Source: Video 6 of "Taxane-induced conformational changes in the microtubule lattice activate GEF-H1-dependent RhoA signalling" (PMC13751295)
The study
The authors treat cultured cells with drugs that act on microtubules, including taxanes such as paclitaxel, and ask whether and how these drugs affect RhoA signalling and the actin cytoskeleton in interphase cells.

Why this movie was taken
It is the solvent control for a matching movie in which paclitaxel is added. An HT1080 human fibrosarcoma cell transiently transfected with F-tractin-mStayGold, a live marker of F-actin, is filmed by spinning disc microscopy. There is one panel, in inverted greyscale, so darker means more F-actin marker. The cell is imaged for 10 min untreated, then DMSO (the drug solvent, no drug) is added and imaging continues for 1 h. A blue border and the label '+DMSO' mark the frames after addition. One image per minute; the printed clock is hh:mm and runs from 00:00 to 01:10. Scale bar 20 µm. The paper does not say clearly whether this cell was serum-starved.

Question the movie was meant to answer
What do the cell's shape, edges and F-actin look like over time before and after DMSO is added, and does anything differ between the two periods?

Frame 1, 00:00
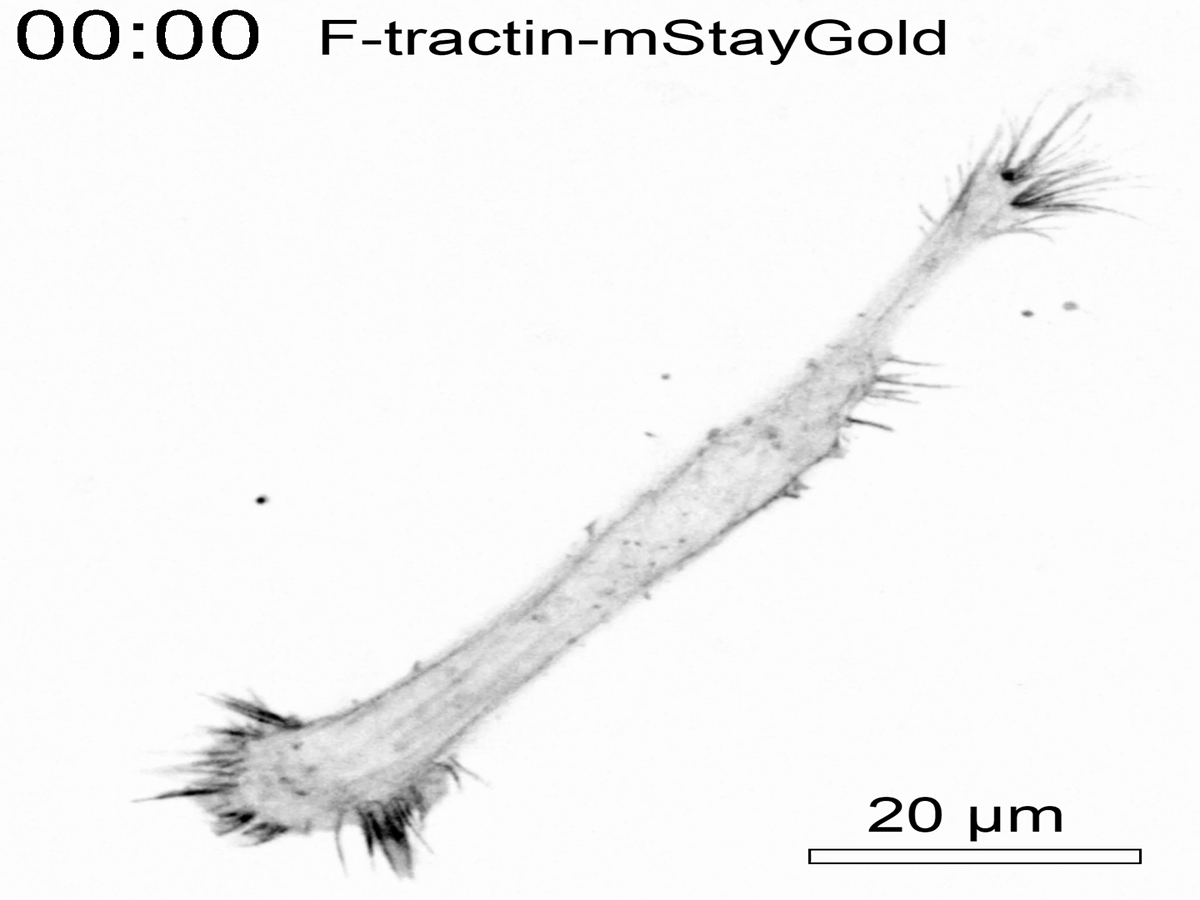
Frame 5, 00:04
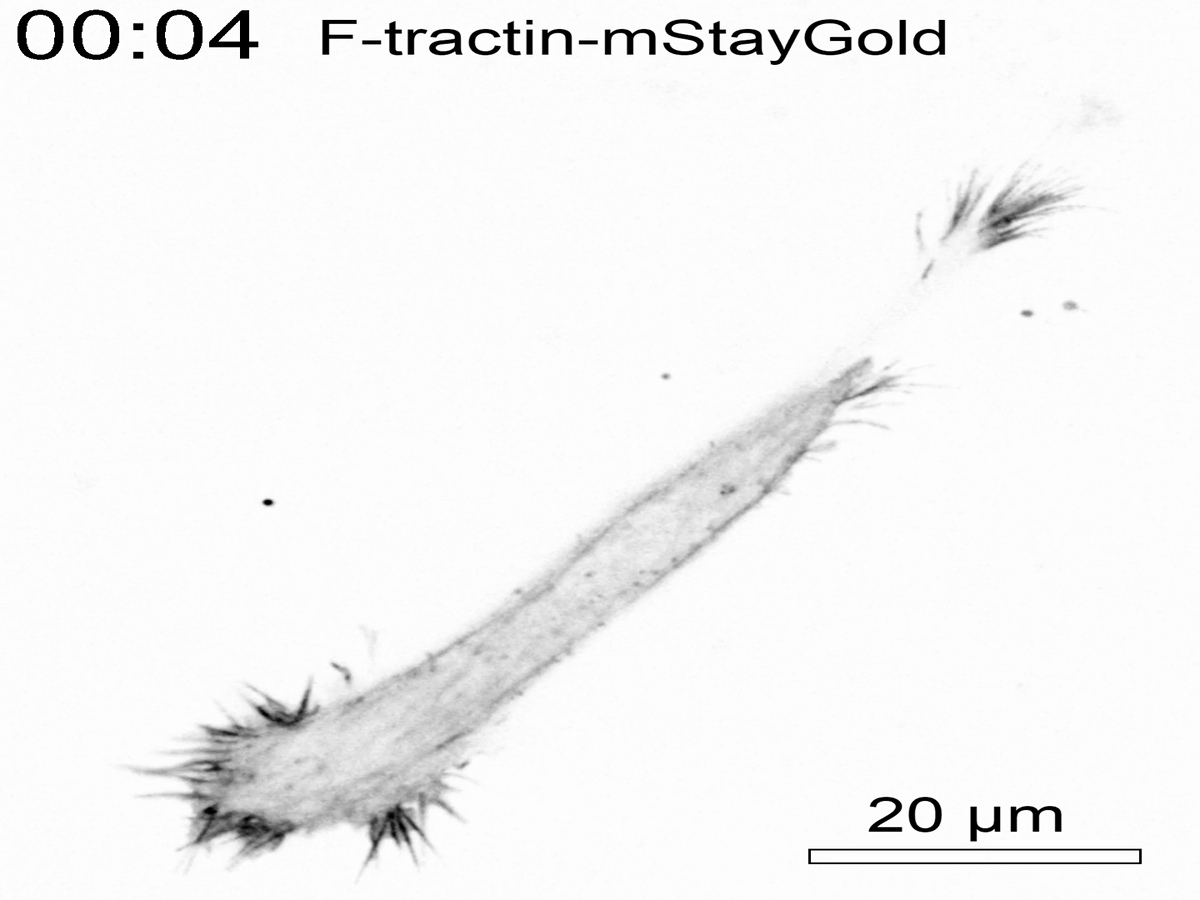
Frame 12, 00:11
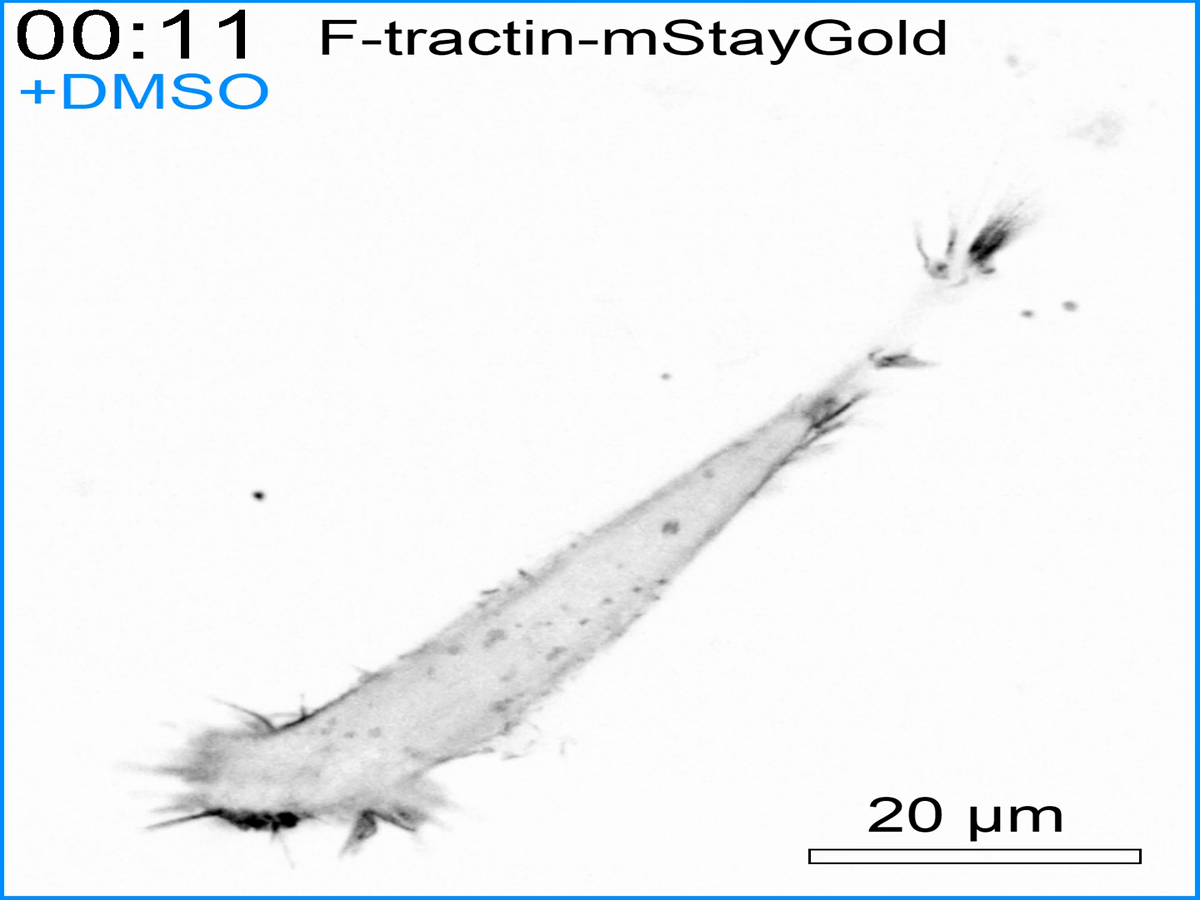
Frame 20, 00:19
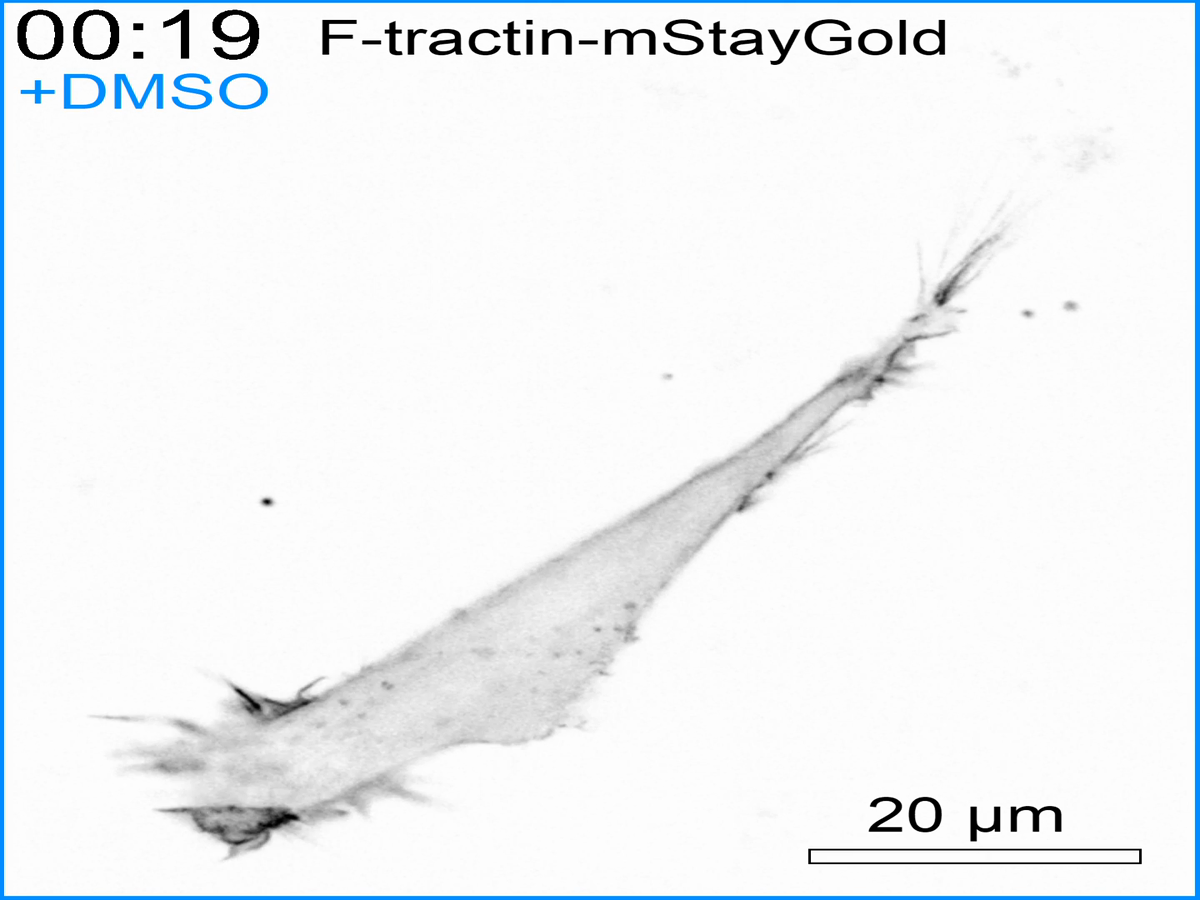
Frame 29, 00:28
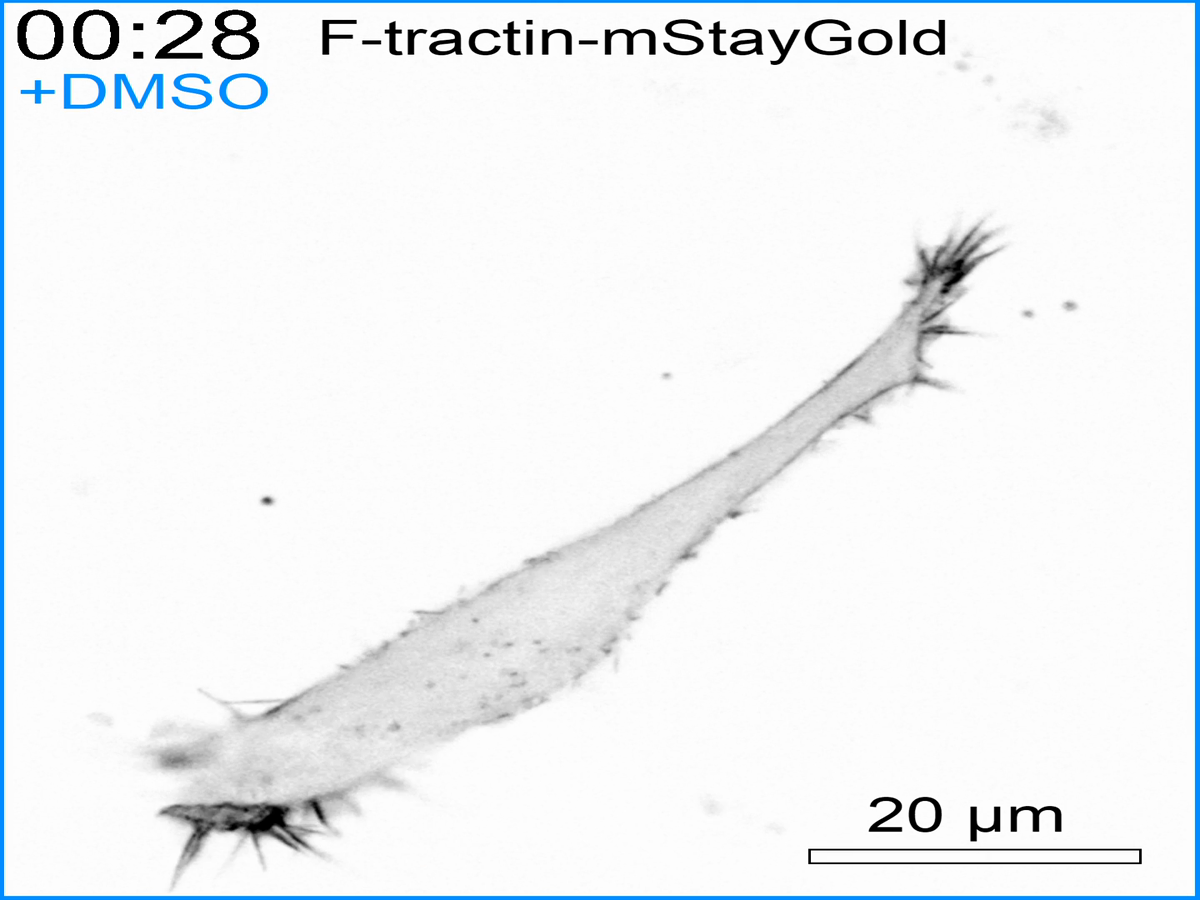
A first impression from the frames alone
Protrusive lobes keep returning to one substrate-fixed site while the cell is remodelled around it. Seen: using the two immobile specks as landmarks, flank spikes mark the body's shoulder here at 00:00; an F-actin patch sits on the faint tether here at about 00:10-00:19; a triangular, concave-edged lobe forms at 00:22-00:24; a triangular sheet at 00:31; a small sheet at 00:40; an angular lobe at 00:51-00:55; and a spiky fan and lobe at 01:03-01:07. By eye these fall within a few micrometres of each other, although cytoplasm left and refilled the neck and the tip moved more than 20 µm. The notes describe individual lobes but not that they share a site from before DMSO. Inference: a lasting adhesion remnant, a matrix patch or a curvature-dependent cortical domain may be remembered and reused. The site is also a bend and shoulder in the cell, so geometry alone could favour it, and smaller spikes occur all along this flank.

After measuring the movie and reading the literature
A cell keeps re-extending near one anchored spot
In one elongated cancer cell the largest side lobes, though only 6 of 17 outward bursts, grew at roughly one spot on the glass while the tip shrank back and regrew, perhaps because an attachment stayed there, as is already known for cells that re-spread into their old outline.

Counted as events, the claim fails: 6 of 17 outward bursts of this HT1080 cell lie at the proposed site, no more than chance (p = 0.32). What survives is narrower. In one cell, the site has the most persistent corner and the largest lobes of the flank.

The cell draws the cytoplasm out of its narrow arm in the first minutes, leaving a faint tether and tip fan, then refills the arm and grows beyond its old tip. Glass specks move by no more than 0.12 µm. From 20 min, mean edge excess peaks 44.6 µm along the axis, and 6 of 6 eight-frame blocks after the tether stage peak within 44.1-44.8 µm; block shifts rarely match it (p <= 0.0012). But a corner is there in 50 of 51 frames, which that test rewards. The edge does cycle, from 6.7 µm at 52 min to 1.0 at 62 and 5.7 at 64. By size, 73% of burst area and the four largest bursts are within about 4 µm, a view chosen afterwards and without its own null. Other fixed stripes exist, and activity partly rises and falls with the adjacent flank.

Before the lobes, spikes cross the point at 0-2 min, and an F-actin spike is there at 10-16 min while the neck is a thin tether. At 60-62 min the edge withdraws, spikes still reach toward its old line, and a fan follows. This fits refilling to a lasting attachment. No adhesion or matrix marker is present, so the cause is untested. The site also lies at the cell's bend, and the body hardly moves, so geometry or an internal domain cannot be excluded.

The paclitaxel movie tests recovery of corners, not repeated lobes. Four of five pre-drug edge peaks return within about 0.45 µm; the fifth is about 2.2 µm off. Three of the four were seen to be vacated. A curled actin remnant stays beside one, whereas another is nearly free of F-actin until a filament reaches it. That is a second cell, not a population.

The passages of the paper found by keyword mention respreading but not return to earlier sites; no figure image was available, and the referee discussion was not readable. The nearest paper opened shows daughters re-spreading along retraction fibres into the mother's footprint; lamellipodia cycling at filopodial adhesions and starting from adhesive corners are also known. What is left is an interphase instance of a known kind. Co-imaging paxillin, membrane and fibronectin on uniform lines would decide it.

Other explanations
(1) Geometry, about 20%: a bend/shoulder favours lobes, and measuring along a straight axis makes a bend look like excess. For: the site is at the bend, and a corner is present in 50 of 51 frames. Against: the spike was at the point at 10-16 min before a shoulder existed there; the edge itself moved by several micrometres; in Video 5 corners returned after the contour was destroyed. Anchor and bend coincide, so they cannot be separated; a uniform-line pattern would be needed.
(2) Chance in a generally active distal flank, about 20%. For: burst counts (p = 0.32, 0.95), co-occurrence along the flank. Against: block-shift p <= 0.0012, burst size, local peak of edge activity.
(3) Internal cortical domain carried by the cell: not excluded. The tip moved but the rest of the body hardly translocated, so substrate and body coordinates are poorly separated; the tip-coordinate peak is lower (0.75 against 1.04 µm) but the tip leaves the strip after about 39 min.
(4) Drift is excluded. A DMSO effect is unlikely as spikes were there before, though display contrast changes after addition.

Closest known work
Nearest: PMC7614879 (opened by passages). Retraction fibres and persistent integrin-matrix adhesions store interphase shape in mitosis, and daughters re-spread into the mother's footprint. Same: refill to earlier edge points. Differs: mitosis and whole outline. Left as new: only that similar recovery is seen at local flank sites in interphase cells.
PMC4167701 (opened by passages): lamellipodia cycle (1.2-1.3 µm) at filopodial integrin adhesions; same recurrence at an anchor, but spreading fibroblasts on fibronectin with integrin imaged.
PMC3237434 (opened by passages): lamellipodia arise at adhesion-rich corners via paxillin; patterned islands and PDGF.
PMC8257581 (opened by passages): MDCK cells leave fibronectin/laminin footprints and return to visited areas; whole-cell paths over hours to days.
Abstract openings only: PMC10165398 (interphase rounding with retraction fibres), PMC7374753 (lateral protrusions on fibres).

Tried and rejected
Failed for the claim: burst-count clustering. Not run: a null for burst-size clustering; randomised sites in true body coordinates; marker imaging (impossible here). First speck centroid was false because cell spikes entered the window, redone in a check. Gain 4 and gain 2 views were clipped, replaced by low-range displays. Edge excess before 20 min rejected as tether-contaminated. Tip-coordinate comparison is weak because the tip leaves the strip. In Video 5, windowed corner picking is replaced by the unwindowed profile, whose shift test is optimistic because neighbouring edge points are correlated; r = 0.92 also includes parts that were never vacated.

